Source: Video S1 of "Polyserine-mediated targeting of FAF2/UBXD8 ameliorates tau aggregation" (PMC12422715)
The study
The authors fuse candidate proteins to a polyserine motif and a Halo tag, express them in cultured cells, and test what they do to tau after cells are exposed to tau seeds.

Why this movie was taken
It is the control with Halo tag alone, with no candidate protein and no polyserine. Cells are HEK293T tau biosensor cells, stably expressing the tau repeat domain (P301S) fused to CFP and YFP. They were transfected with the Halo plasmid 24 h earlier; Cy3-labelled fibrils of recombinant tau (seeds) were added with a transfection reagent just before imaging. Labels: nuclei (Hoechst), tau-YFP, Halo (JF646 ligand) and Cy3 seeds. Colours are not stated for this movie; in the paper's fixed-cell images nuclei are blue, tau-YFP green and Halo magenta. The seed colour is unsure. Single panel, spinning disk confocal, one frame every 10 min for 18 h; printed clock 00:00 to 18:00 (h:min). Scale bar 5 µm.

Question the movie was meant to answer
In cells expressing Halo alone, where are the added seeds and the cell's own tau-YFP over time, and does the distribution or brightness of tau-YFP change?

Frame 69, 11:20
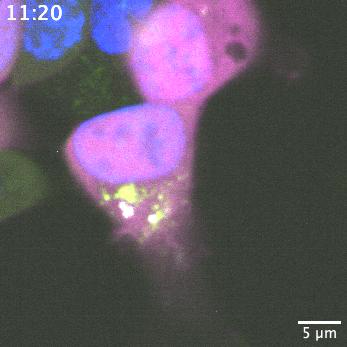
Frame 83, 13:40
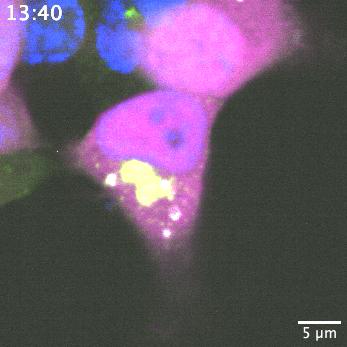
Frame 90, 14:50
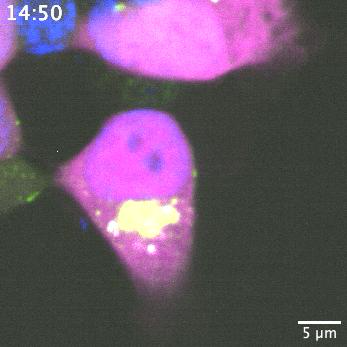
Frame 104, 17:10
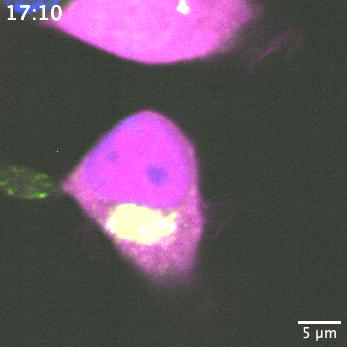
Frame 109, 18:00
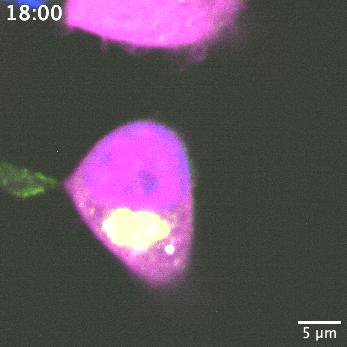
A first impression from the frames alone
The nucleus loses diffuse tau-YFP while the inclusion grows only in the cytoplasm. The central nucleus becomes tau-poor during rapid inclusion growth (11:20-13:40) and stays so, while the upper nucleus keeps more tau-YFP under the same illumination. Growth flattens as the nucleus empties. Inference: tau fragments exchange between nucleus and cytoplasm, so one cytoplasmic inclusion drains both and limits its own growth. Nuclear dimming would then be a readout of conversion that does not depend on the saturated inclusion.

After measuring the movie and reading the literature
Nuclear tau fades as a cytoplasmic clump grows
In three of three followed cells that grew a large tau clump, the diffuse tau signal in the nucleus faded within hours, while two neighbours without a clump kept theirs.

Tests that could not be run come first: nucleus-cytoplasm exchange, total tau-YFP per cell, and protein turnover. What follows is therefore a seen loss of nuclear signal with an inferred cause.

The middle cell of Video S1 holds diffuse tau repeat domain-YFP in nucleus and cytoplasm. An inclusion grows beside the nucleus from about 10 h, and the nucleus then goes dark in the tau channel and stays dark. Green in the segmented nucleus falls from 89 to 34, while the upper nucleus stays at 76-80. Halo in the same nucleus rises, which argues against a focus shift. The final value is close to the green that Halo's display colour adds.

Nuclear loss was found in 3 of 3 followed cells with a large inclusion, from two movies, and in 0 of 2 same-field neighbours without one. In the S2 right-hand cell, with little Halo and colours not clipped at the measured frames, unmixed nuclear YFP drops from 52 to 4; its neighbour stays near 70. The polyserine cell in S2 drops later and more slowly. The followed cells in S3 and S4, with FAF2 constructs, fell 18% and 8%. Some nuclei in S1, S2 and S3 are YFP-poor with no inclusion visible beside them. These were not measured, and mean that a dark nucleus by itself does not prove conversion.

The best explanation is a shared sink: the inclusion takes soluble tau and the nuclear pool follows. The S2 cell's cytosol dims as well, although that measure is noisy. Changed turnover remains possible. In the same S2 cell the early aggregate overlies the nucleus, so a purely cytoplasmic site is clear only in S1.

The claim that growth stops because the nucleus empties is not supported. In S1 the inclusion area is nearly flat by 11:50, with only about a quarter of the nuclear loss done; midpoints are 11.0 and 12.6 h. In S2 the order is unresolved. Clipping hides inclusion mass.

The source paper shows the effect without comment in Fig 4A, plots only aggregate signal in Fig 4B, and shows little nuclear YFP in Fig 1. Document S1 was not available. The nearest opened paper reports aggregates depleting nuclear TDP-43; a preprint in this tau line reasons that monomer can enter the nucleus. What remains new is a three-cell time course for tau, an expected mass-balance effect of modest interest.

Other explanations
1. Focus shift: under 5%. Halo in the same S1 nucleus rises and its outline and nucleoli stay visible. Single plane, no z-stack.
2. Bleaching or drift: under 5% as the main cause; the two in-field neighbours are flat. It could contribute to the 8-18% falls in S4 and S3.
3. Display crosstalk: Hoechst adds about 0.11-0.15 of its blue value to green, Halo about 0.13 and rising. Part of the S1 fall could be Hoechst change; S2 right-hand cell, unclipped at the measured frames, still loses over 90%. The unmixing colours are estimates: they give slightly negative Halo (-4 to -14) in the S2 control.
4. Reduced synthesis or faster degradation of tau-YFP in converting cells: about 15% as the main cause. The Halo-rich, seed-bearing upper S1 cell keeps its nuclear YFP, which argues against a plain seed or Halo effect, but turnover was not measured.
5. Altered nuclear transport: about 5%. The S2 cytosol dims too, favouring a shared sink.

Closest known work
Nearest opened: PMC10023653, live cells: nuclear or cytoplasmic aggregation-prone TDP-43 sequesters and depletes free nuclear TDP-43. Same: an aggregate drains a nuclear pool. Differs: TDP-43 not tau; new here is only the tau repeat-domain time course in three cells.
PMC12934672 (passages read; 2026 preprint, same biosensor line): cytoplasmic aggregates precede nuclear ones, implying some monomeric tau can enter the nucleus. Differs: no nuclear diffuse time course in the passages seen.
PMC3011017 (opened): bleaching a cytoplasmic spot drains the soluble huntingtin-fragment pool while inclusions hold theirs. Differs: polyglutamine, cytoplasmic.
PMC9894937 (opened): tau repeat-domain-YFP is diffuse until seeded; inclusions balance formation and disaggregation. Differs: no nuclear time course in the passages read.
PMC9934293 (opened): live imaging of the same biosensor cells; nuclear depletion not mentioned in passages read.
PMC7364478, PMC11910105 (keyword passages): nothing relevant returned. PMC8141031 could not be opened.

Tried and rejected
Full unmixing in S1: red and blue clip in nuclei. Inclusion mass: G clipped. S1 cytosol ring (52 -> 40, midpoint CI 10.8-13.8 h): Halo crosstalk and failed masks in some frames. S2 control disc after frame 82 leaves the nucleus (sharp drop, a check plot), excluded. S2 right-hand inclusion area includes seed pixels and jumps (841 px at frame 62, 1633 at 65, 1408 at 89). S1 'left' trace is cytoplasm of another cell, not a nuclear control. Segmentation failed before frame 46 and in scattered frames; the hand-placed disc gave the same midpoint. Upper-nucleus pixels at matched Halo level (R 165-190) gave G 70, 67, 68, 59 at frames 75, 80, 85, 90 (283 pixels at the last), against 42 for the central nucleus at frame 90. Inclusion kinetics of the S2 polyserine cell and of other converting cells (for example the mitotic cell in S4) were not measured.

